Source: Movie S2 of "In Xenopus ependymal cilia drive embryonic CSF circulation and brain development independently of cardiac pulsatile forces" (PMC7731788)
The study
The authors use optical coherence tomography (OCT), a label-free cross-sectional imaging method, to follow the brain ventricles and the fluid inside them in living Xenopus tropicalis embryos and tadpoles, and test what the heart and cilia contribute to CSF flow.

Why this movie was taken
Flow is normally tracked with particles naturally present in the ventricles, which limits detection. Here polystyrene microbeads in artificial CSF (4 nL; 0.81 or 4.61 µm beads, size not stated for this movie) were injected into the ventricular space at the hindbrain of a stage 30 animal embedded in agarose. No genetic treatment is mentioned. Greyscale is OCT signal; there is no fluorescent marker. Mid-sagittal plane, three panels: left, pre-injection; middle, post-injection; right, apparently the same post-injection view with fixed arrows labelled "microbeads". The top-left counter is the frame number (0 to 499). The caption says 30 fps, but whether this is acquisition or playback rate is unclear. Scale bars 50 µm, horizontal and vertical.

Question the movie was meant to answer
What, if anything, do beads in the ventricular space show about CSF movement at stage 30?

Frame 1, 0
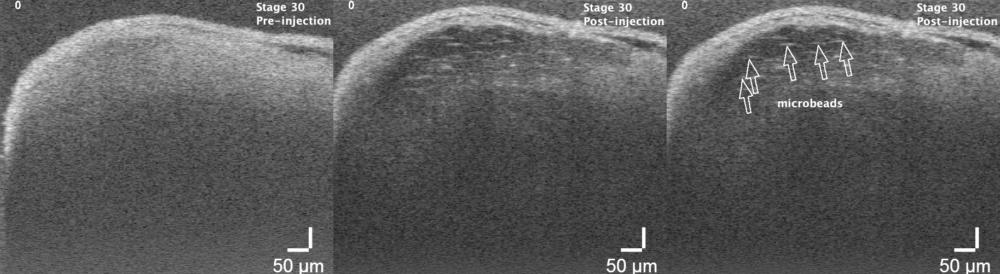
The system is the young hindbrain ventricle of a tailbud embryo: a fluid-filled cavity enclosed by neuroepithelium, with a thin roof under the epidermis. In older Xenopus tadpoles, beating cilia on the ventricular lining are the main drive of CSF (PMC3848805); the heart has been proposed as a second drive, but the caption of this study's cardiac ablation movie says circulation continues without it. At stage 30 both are probably weak or absent: X. tropicalis heart contractions begin around stage 35 (PMC2786259), and in X. laevis the cilia regulator foxj1 first appears in the hindbrain roof at about stage 31 (PMC3848805). Too few natural particles could hide a flow that exists, so the beads serve as added tracers: directed drift would reveal bulk flow, rocking would suggest pulsation, and random jitter would suggest diffusion alone.

Before injection, the tissue beneath the strongly scattering surface layer looks almost uniform, with no clearly resolved lumen or suspended particles. In X. laevis the ventricles are nearly closed at stages 30 to 34 (PMC3350447), so the lumen here may simply be too narrow to see. After injection, a darker, low-scattering space lies under the roof, dotted with bright reflectors that the arrows identify as microbeads. The 4 nL bolus has probably opened the cavity, though a difference in imaging plane could contribute. Beads sit at several depths, so tracer is widely distributed, but some may touch the walls. Their sideways elongation need not mean motion, since OCT can broaden a point laterally; a single frame cannot show flow.

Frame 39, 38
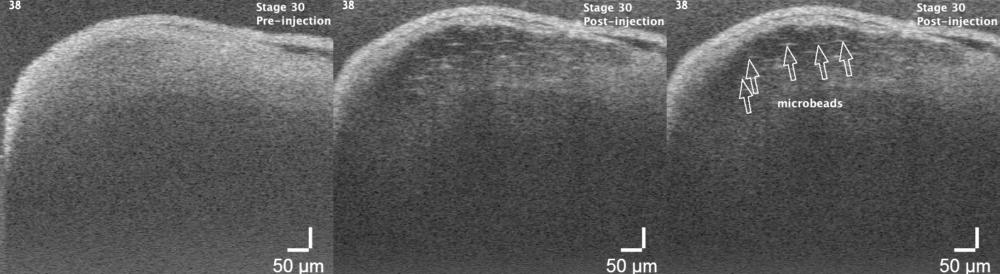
The hindbrain CSF shows no bulk flow over this interval: beads at several depths, from just under the roof to deeper in the cavity, keep essentially the same positions relative to each other and the walls. They brighten and fade a little, but this is flicker rather than displacement. The roof and tissue also stay put, with no visible pulse that would rock the fluid.

At this scale viscosity dominates, so suspended beads should follow any current almost instantly; their stillness suggests that neither heart nor cilia is moving the fluid appreciably, probably because both drives are immature. If 30 fps is the acquisition rate, this covers only about 1.3 s, yet the bead pattern as a whole shifts by no more than about 0.3 µm, so a shared current faster than a few tenths of a µm/s would have shown. Individual sites shift by up to 1 to 2 µm with no common direction, which is no more than diffusion or speckle change could produce. Beads stuck to the lining or to one another remain an alternative.

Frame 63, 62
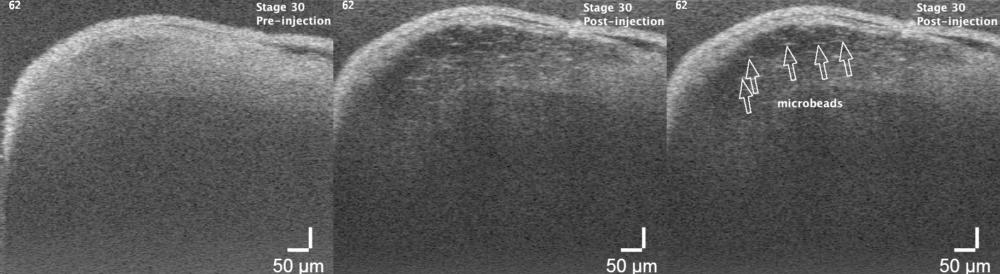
The hindbrain CSF still shows no directed movement: the beads stay spread through the same depths beneath the roof, with no consistent drift and no back-and-forth displacement. Their brightness varies from frame to frame, but the bead pattern holds together better than the speckle of the uninjected brain tissue, so the flicker gives no sign that beads are being carried away. The roof and head outline are also steady to within about a micrometre.

If 30 fps is the acquisition rate, the record now spans about 2 s, long enough that a regular heartbeat of one or two beats per second, coupled to the fluid, should have rocked the beads at least once. Its absence makes strong cardiac pulsation in the ventricle less likely, though very small oscillations remain possible. Beads still held at several depths do not prove attachment, because even the larger polystyrene beads would sink only about a micrometre in that time. Still fluid and stuck beads therefore both remain possible.

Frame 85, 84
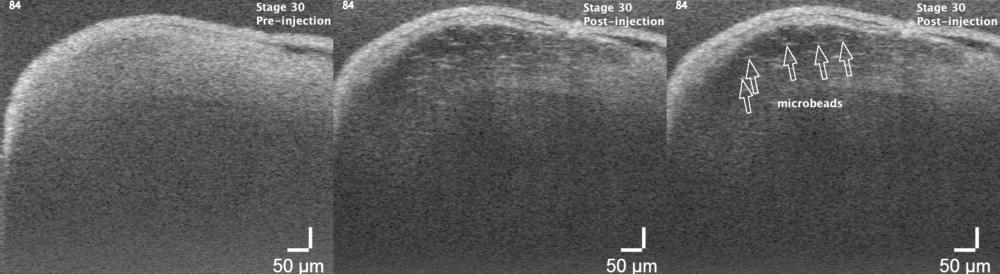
The hindbrain CSF did not visibly change: the more distinct beads recur at the same sites beneath the roof, without shared drift or rocking. This also argues against a strong current across the midline, which would carry beads out of this sagittal plane and replace them with others at new positions. The dim, brief reflectors are too close to the speckle flicker of the uninjected tissue to follow individually.

The roof neither sags nor bulges, so the cavity shows no sign of draining through the injection site or still relaxing after the bolus; any flow from the injection itself has probably died away. If 30 fps is the acquisition rate, about 2.8 s have now passed without displacement, tightening the limit on a steady current to roughly a few µm/s. Weak or absent propulsion remains the likely explanation, but beads held by the lining would look the same.

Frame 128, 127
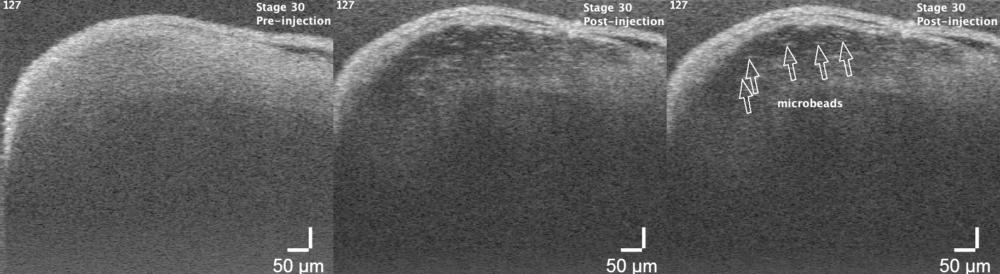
The hindbrain CSF did not visibly change: the more distinct beads beneath the roof show no shared drift relative to the walls. The small differences in brightness and apparent bead shape come and go between frames and are no larger than the flicker in the uninjected tissue. The roof does sway very slightly in depth, by about half a micrometre at most, with a cycle of roughly 21 frames, and the beads ride along with it. The injected head therefore moves as one piece, and the fluid is not being rocked against its walls. Vibration of the preparation could do this as well as a faint body pulsation, and the separately recorded uninjected head sways similarly.

If 30 fps is the acquisition rate, the record now covers about 4.2 s, several cycles of any ordinary heartbeat, which makes a missed pulse in the CSF less likely. Weak or absent cardiac and ciliary drive remains the simplest explanation. Attachment to the lining is still open: free small beads would have diffused only about 2 µm, and free larger ones sunk about as far. By the end of the recording, larger free beads should sink perhaps 10 µm, a more useful test.

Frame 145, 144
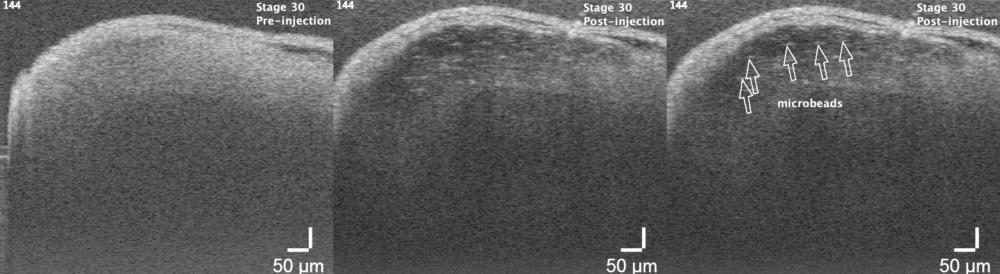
The uninjected head shifts suddenly at the end of this interval. Its outline is steady until just before the current frame, then the anterior face takes on a new contour with a small shoulder and notch, while the dorsal surface changes much less. Growth or morphogenesis could not act within a few frames. A brief muscle twitch is plausible, since Xenopus embryos of about this age can flex the trunk, and a small tilt or roll would bring a different slice of the head into the plane. Slippage in the agarose, a stage shift or a cut in the recording would look similar.

This is a separate recording from the injected one, so it says nothing about forces on the beads. In the injected hindbrain, the roof holds still and the more distinct beads stay at their depths without shared drift or rocking. The CSF therefore still shows no detectable flow.

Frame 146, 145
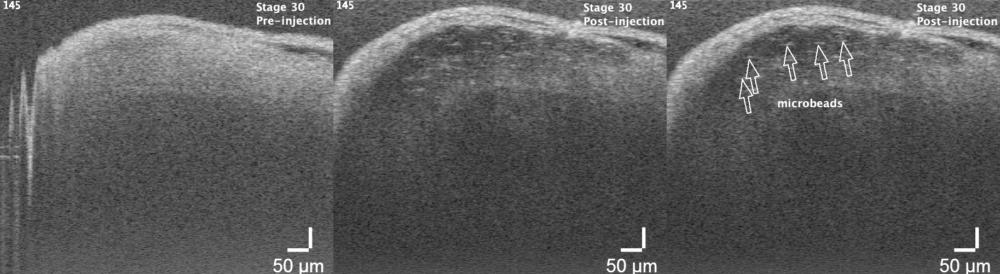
The uninjected head probably did not move as an animal would move. Its anterior face now lies about 50 µm further back, and several narrow steep echoes stand in front of it, while the dorsal crest and the surface behind it keep their position. OCT builds each section line by line, so repeated edges suggest that the beam crossed the steep face several times within one sweep. If frames take about 33 ms and the sweep is even, those crossings fall within a few milliseconds, too fast for a muscle twitch and too local for whole-head bending. I would therefore now favour a scan or mechanical disturbance over the twitch suggested earlier, for the shoulder and notch too, though a jerk beginning mid-sweep cannot be excluded.

In the separately recorded injected hindbrain, the roof holds steady and the more distinct beads show no shared displacement, so the CSF still shows no detectable flow.

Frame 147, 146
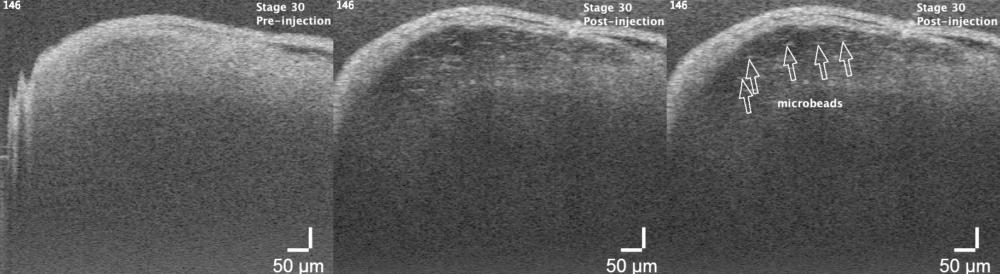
The uninjected head is regaining its smooth anterior contour: the notch near the top of the face has rounded out, and the gaps between the steep echoes are shallower as the echoes begin to merge with the tissue. The dorsal crest and the surface behind it barely change. This partial recovery within one frame fits a brief disturbance that is dying away. It rules out lasting deformation, but a twitch followed by elastic recoil in the agarose could also recover. The two leading echoes return at nearly the same places along the face, which is easier to explain if the disturbance is locked to the scan than if the embryo moves freely, though two frames cannot settle it. Nothing here points to a heartbeat or to CSF pressure.

In the separately recorded injected hindbrain, the roof and the more distinct beads keep their positions apart from speckle flicker, so the CSF still shows no detectable flow.

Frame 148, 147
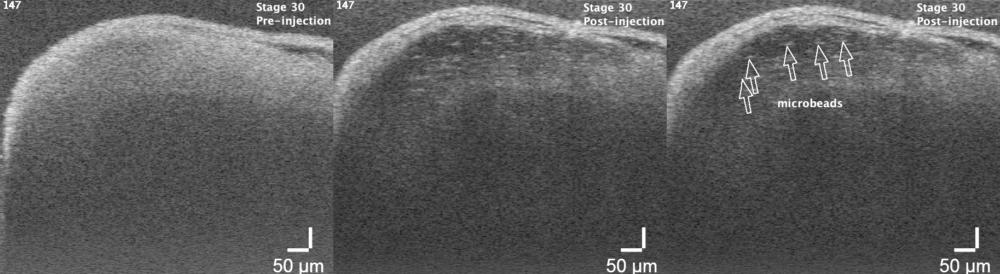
The uninjected head is back to its smooth anterior contour: the steep echoes have gone and the face curves down unbroken, while the dorsal surface has hardly moved. The disturbance therefore lasted only three frames, 0.1 s if 30 fps is the acquisition rate, and left no visible deformation. That rules out tissue damage, morphogenesis or lasting slippage in the agarose. A muscle twitch can be this brief, so duration alone does not exclude one, but the broken, repeated edges and the still dorsal crest keep a scan or mechanical disturbance more likely. A heartbeat is a poor explanation, since nothing similar was noted in the preceding frames.

In the separately recorded injected hindbrain, the roof and the more distinct beads hold their positions within speckle flicker, so the CSF still shows no detectable flow.

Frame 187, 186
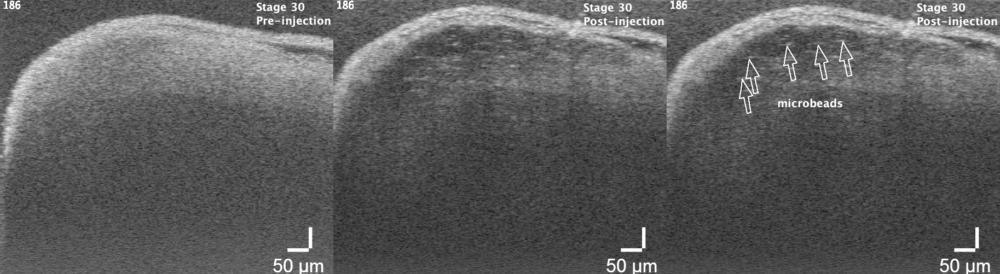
The hindbrain CSF did not visibly change: the more distinct beads recur beneath the roof at the same depths, with no shared drift or rocking. Some look fainter in the current frame, but faint vertical seams cross cavity and tissue alike, so this is probably a scan effect rather than beads leaving the plane. The roof and head outline hold steady, and the uninjected head has kept its smooth anterior contour without a repeat of the brief disturbance. That event was therefore not part of a regular heartbeat-like rhythm.

If 30 fps is the acquisition rate, the record covers about 6 s, and a steady in-plane current faster than 1 or 2 µm/s should by now be noticeable. Weak or absent cardiac and ciliary drive is still the simplest reading. Larger free beads should have sunk about 0.7 µm since the last note, yet the mean depth of the bead pattern changes by only about 0.1 µm. That begins to argue against large beads sinking freely, but attachment to the lining is not excluded.

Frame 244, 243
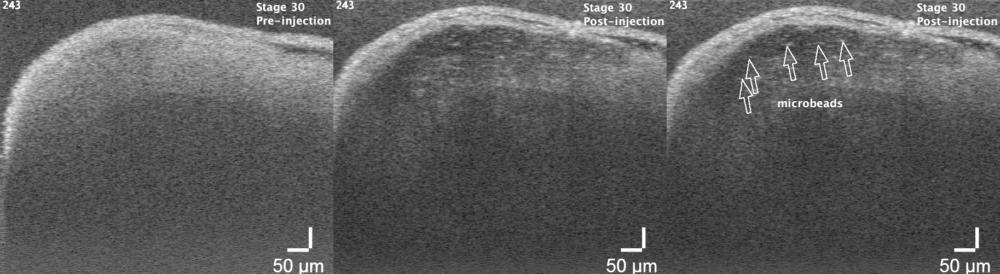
The hindbrain CSF still shows no detectable flow: the more distinct beads, both those close beneath the roof and those deeper in the cavity, recur at the same sites without shared drift or rocking. Several fade and then reappear in place, which supports the earlier reading that fading reflects the imaging rather than beads being carried out of the plane. The roof and cavity keep their shape, so nothing suggests wall pulsation or leakage of the injected fluid.

If 30 fps is the acquisition rate, about 8 s have passed, and a steady in-plane current above roughly 1 µm/s becomes unlikely. Weak or absent cardiac and ciliary drive therefore remains the simplest explanation. Larger free beads should have sunk about 1 µm in this interval alone, but the bead pattern changes mean depth by less than 0.2 µm. If depth runs along gravity, that favours small beads or beads held by the lining.

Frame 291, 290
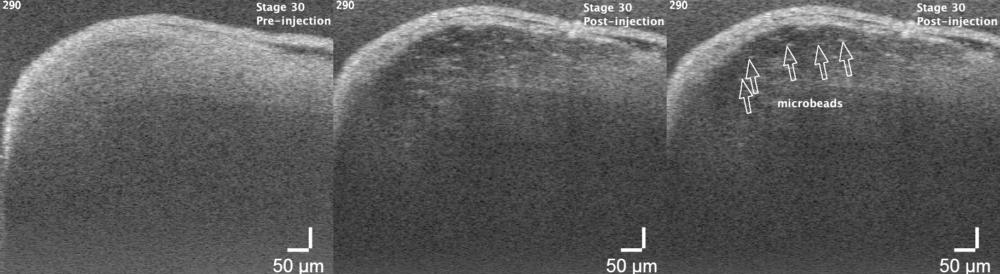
The hindbrain CSF did not visibly change. The more distinct beads, both just under the roof and deeper in the anterior part of the cavity, recur at the same depths with no shared drift or rocking, and the roof holds steady. The largest frame-to-frame differences now lie in the uninjected tissue, where no beads are present, so flicker of this size in the injected cavity need not mean fluid motion.

One refinement to the first note: the uninjected head has a faint, slightly darker band beneath its dorsal surface that persists through the flicker. It could be a narrow ventricle or simply less-scattering neural tissue. If it is lumen, the injection probably widened an existing space.

At 30 fps, nearly 10 s have passed without displacement, which favours weak or absent cardiac and ciliary drive. Larger free beads should have sunk 5 to 6 µm; no common descent is evident, so small beads or attachment remain possible.

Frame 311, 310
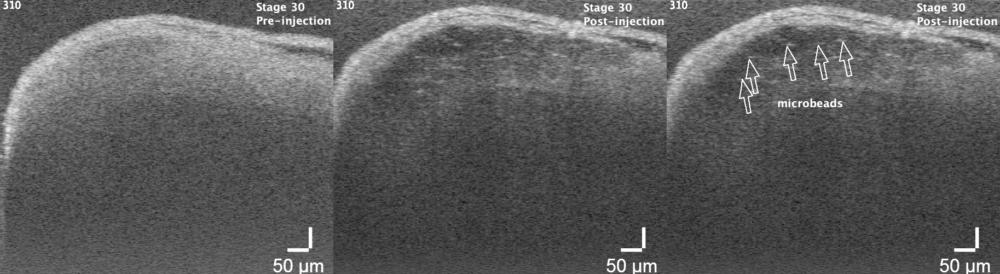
The hindbrain CSF did not visibly change: the more distinct beads beneath the roof and deeper in the anterior cavity stay at the same sites, with no shared drift or rocking. One faint reflector deep in the anterior head is dimmer now than at the start of the interval, but it fades and partly returns between frames, so it gives no evidence of transport. The roof holds its shape, and the uninjected head shows only flicker, with no repeat of its brief disturbance.

At 30 fps, just over 10 s have passed, and weak or absent cardiac and ciliary drive remains the simplest reading. Free small beads should by now have wandered about 3 µm along each axis and larger ones sunk about 6 µm. At about 8 s most of the bead pattern could still be matched to the start, with no average change in depth, so large beads sinking freely are unlikely. Beads that look surrounded by fluid in this section could still touch a side wall outside the plane, so attachment is not excluded.

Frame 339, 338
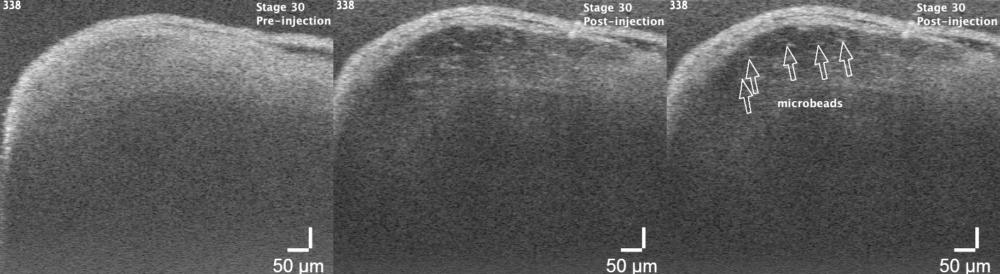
The hindbrain CSF did not visibly change: the more distinct beads just beneath the roof and deeper in the anterior cavity keep their depths and spacing, with no shared drift or rocking. The faint patch deep in the anterior head brightens and dims at random from one frame to the next around a constant level, so it carries no material anywhere. The roof stays still, and the uninjected head shows only flicker, its faint subsurface band persisting.

Weak or absent cardiac and ciliary drive remains the simplest reading. My speed limits assume acquisition at 30 fps, giving about 11 s so far. If frames were taken more slowly, the same stillness would cover a longer time and exclude even slower currents, but a fast pulse would be sampled less well. Slower acquisition would also give free beads longer to sink or diffuse, making their fixed positions stronger evidence for attachment, which these frames still cannot settle.

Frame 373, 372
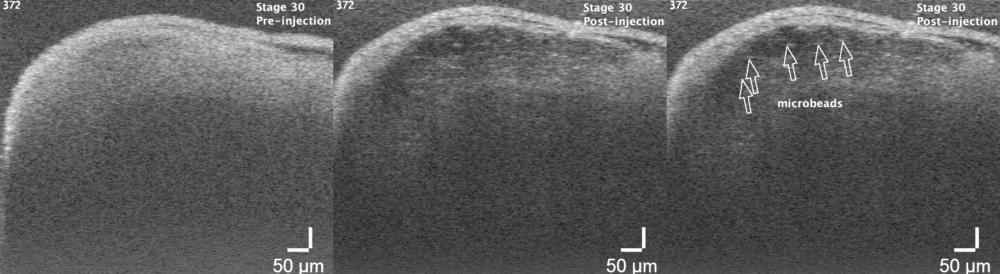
The hindbrain CSF did not visibly change. The more distinct beads in the dark space beneath the roof recur at about the same depths and spacing, with no shared drift or rocking, and the roof and head outline stay put. The diffuse patch deep in the anterior head happens to be bright in the last frame, but it flickers at random around a steady level. The strongest differences are speckle flicker in the uninjected head, where there are no beads.

Not every bright point is equally informative. Those in the grainy band along the lower side of the cavity could be beads resting on the floor, or simply scattering neuroepithelium, and would stay still even if the fluid moved. The case for still CSF therefore rests on beads within the dark space. At 30 fps, about 12 s have passed, and larger free beads there should have sunk about 7 µm. Their mean depth is instead almost unchanged, so small beads or attachment remain the alternatives alongside weak cardiac and ciliary drive.

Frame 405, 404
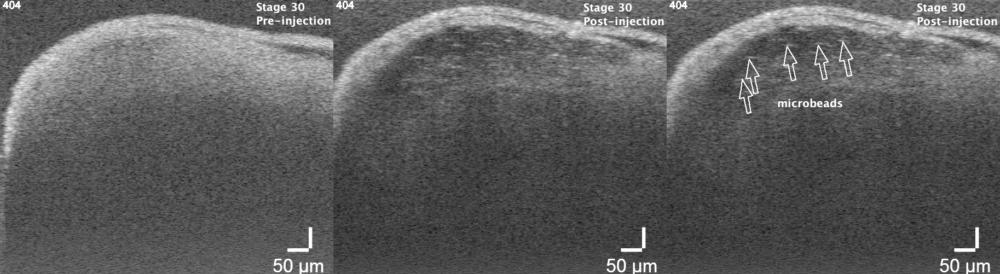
The hindbrain CSF did not visibly change: the more distinct beads in the dark space beneath the roof recur at the same depths and spacing, with no shared drift or rocking. The roof and head outline hold steady, and the uninjected head shows only flicker around its faint subsurface band.

The patch deep in the anterior head flickers from frame to frame without a trend. In some frames it breaks into faint streaks running along the beam direction, and it lies beneath the anterior beads, so it is probably optical, perhaps light scattered repeatedly by them, and says nothing about fluid or tissue movement.

At 30 fps, about 13.5 s have passed, and larger free beads should have sunk nearly 8 µm, enough to notice for the sharper reflectors. No common descent is evident; in this interval alone the pattern changes depth by about 0.1 µm where about 0.6 µm would be expected. Free larger beads therefore become unlikely if depth runs along gravity, leaving small beads or attachment to the lining. If the beads are small and free, their stillness still points to weak or absent cardiac and ciliary drive.

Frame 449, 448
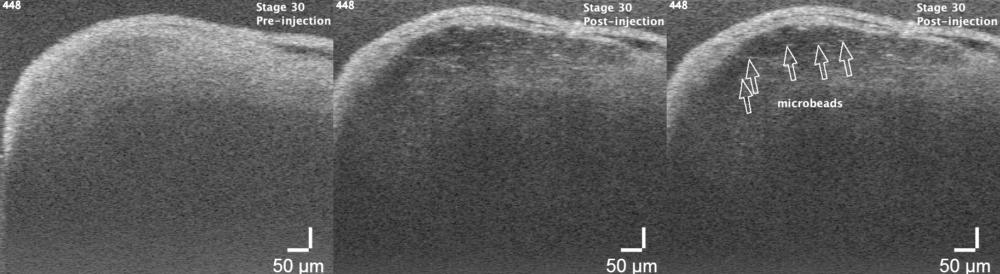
The hindbrain CSF did not visibly change. Reflectors stay scattered through the dark space beneath the roof, with no shared drift or rocking, and the roof and cavity keep their shape. The largest differences are again speckle flicker in the uninjected head, which contains no beads.

The bead pattern changes in mean depth by less than 0.1 µm in this interval, where larger free beads should have sunk almost 0.9 µm. That makes freely sinking large beads unlikely, provided imaging depth runs along gravity and 30 fps is the acquisition rate. Small beads, or beads of either size held by the lining, fit better.

The mean sideways shift is just as small, so a shared in-plane current of even 1 µm/s would have been seen over these 1.5 s. Individual reflectors do change by up to a micrometre or so, in no common direction, and some fade while others brighten nearby, so not every bead can be followed from the start. Weak or absent cardiac and ciliary drive remains the simplest reading.

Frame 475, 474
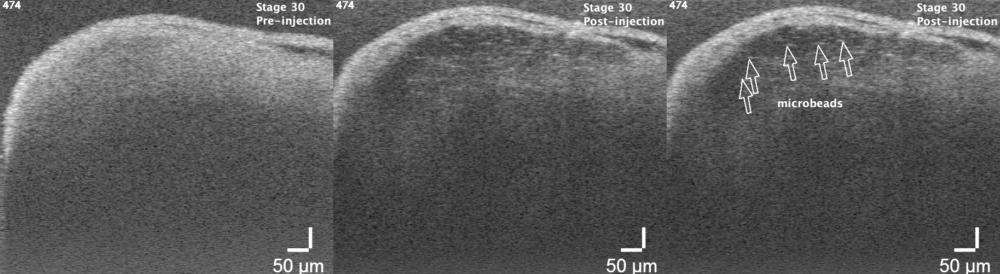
The hindbrain CSF did not visibly change: reflectors stay spread through the dark space beneath the roof, and the sharper ones recur at about the same depths with no shared drift or rocking. The roof keeps its shape, and the largest differences are speckle flicker in the bead-free, uninjected head.

After nearly 16 s at 30 fps, weak or absent cardiac and ciliary drive is still the simplest reading, with attachment to the lining unresolved. The result concerns stirring and does not show that the ventricle is inactive. In other vertebrate embryos, the neuroepithelium inflates the ventricles by ion-driven fluid secretion over hours, which would be too slow to displace beads here.

Nor would still fluid be unmixed for molecules: a typical protein would diffuse roughly 100 µm in about a minute, so signals could probably spread locally before flow begins, although transport along the whole brain would be slow.

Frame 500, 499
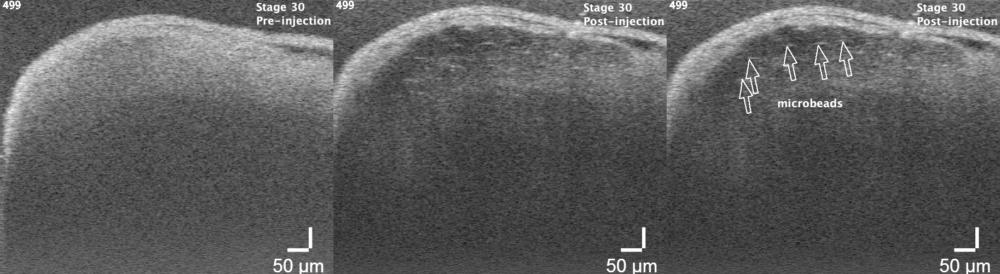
The hindbrain CSF ends the recording without detectable flow. Reflectors remain spread through the dark space beneath the roof, with no shared drift or rocking. The roof and cavity keep their shape, and the uninjected head shows only speckle flicker. Over the whole record the bead pattern has changed slowly, much more than the roof has: about half of it still matches the start, in nearly the same places, while other reflectors have faded or appeared. That could be diffusion, exchange with neighbouring planes or speckle change, but it has no common direction.

Adding tracer makes it unlikely that flow at stage 30 was missed simply because natural particles were scarce: beads were available at several depths and did not report a coherent current or a pulse over nearly 17 s at 30 fps. Beads injected into a stage 49 tadpole in the same study stream so fast that the hindbrain pattern is lost within about three frames, so such beads do report flow where it exists. The simplest explanation is that neither heart nor cilia yet moves the fluid appreciably, but the movie shows only the stillness and tests neither drive. Beads held by the lining could still hide a weak flow, and the stage 49 animal cannot exclude that, since its ventricle is much wider.

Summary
In older Xenopus tadpoles, beating cilia are the main drive of CSF (PMC3848805); a cardiac contribution is disputed. At stage 30 both are probably immature: X. tropicalis heart contractions begin around stage 35 (PMC2786259). Injected beads serve as tracers because viscous fluid would carry free beads with any current. The uninjected head has no clear lumen, whereas the injected hindbrain has a dark space beneath its roof with reflectors at several depths (0). Across 0 to 499 (about 17 s if acquired at 30 fps), beads showed no coherent stream: within each interval the pattern shifted by about half a micrometre or less. The injected head swayed in depth by up to half a micrometre, about once every 21 frames, but beads moved with the roof, so nothing rocked the CSF against its walls; the uninjected head swayed similarly. The uninjected head's contour broke up at 144–146 and recovered by 147, probably from a scan or mechanical disturbance.

The reflector pattern is not fixed. It changes gradually until only about half still matches the start, while the roof hardly changes, so beads cannot all be followed from 0 to 499.

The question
Largely yes, within limits. The beads report no detectable directed or pulsatile CSF flow at stage 30. Frames 0–38 show this over a short interval; 84–127, 186–243 and 448–499 repeat it. A shared in-plane current of 1 µm/s would have been detected, so slower flow, flow across the plane and small local movements remain possible. Tracer was plentiful, and beads in a stage 49 animal of the same study lose their hindbrain pattern within about three frames, so scarcity of particles is an unlikely reason for seeing none. The result fits the study's companion movie, which labels the first visible CSF movement at stage 32. Beads attached to the lining could also look still. Nor does the movie identify the cause: immature heart and cilia are plausible, but neither is tested. Time limits depend on 30 fps being the acquisition rate.

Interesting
1. The injected hindbrain has an obvious dark space that the uninjected head lacks. In X. laevis the ventricles are nearly closed at stages 30–34 (PMC3350447), so the bolus may have opened a narrow slit, which could itself weaken flow or stretch the lining. Confidence is moderate, since the plane may differ. Test: image one embryo in three dimensions before, during and after injection, varying the volume.

2. Beads do not sink. Large free beads should sink about 0.6 µm/s, roughly 9 µm by the end, but their mean depth hardly changes. Their depth wander is also only about half that expected for small free beads in water, and part of it appears in the roof too. Some beads may therefore be held or hindered, by the lining or by crowding. Confidence is low to moderate, because bead size, frame rate and the direction of gravity are not stated. Test: track fluorescent beads of known size for minutes, with non-stick beads and killed embryos as controls.

3. A dark slit lies beneath the posterior surface in both animals (0, 372, 499), so injection did not create it. It could be a gap under the epidermis or the narrow caudal hindbrain lumen; in the companion stage 32 movie, arrows for the first CSF movement point to similar narrow dark clefts. In the injected animal a small reflector builds up in the slit from about 130, is brightest around 180–260 and fades by about 380, without travelling, so it shows no flow there. Confidence is low on identity. Test: section the region, and inject dye into the ventricle to see whether it enters.

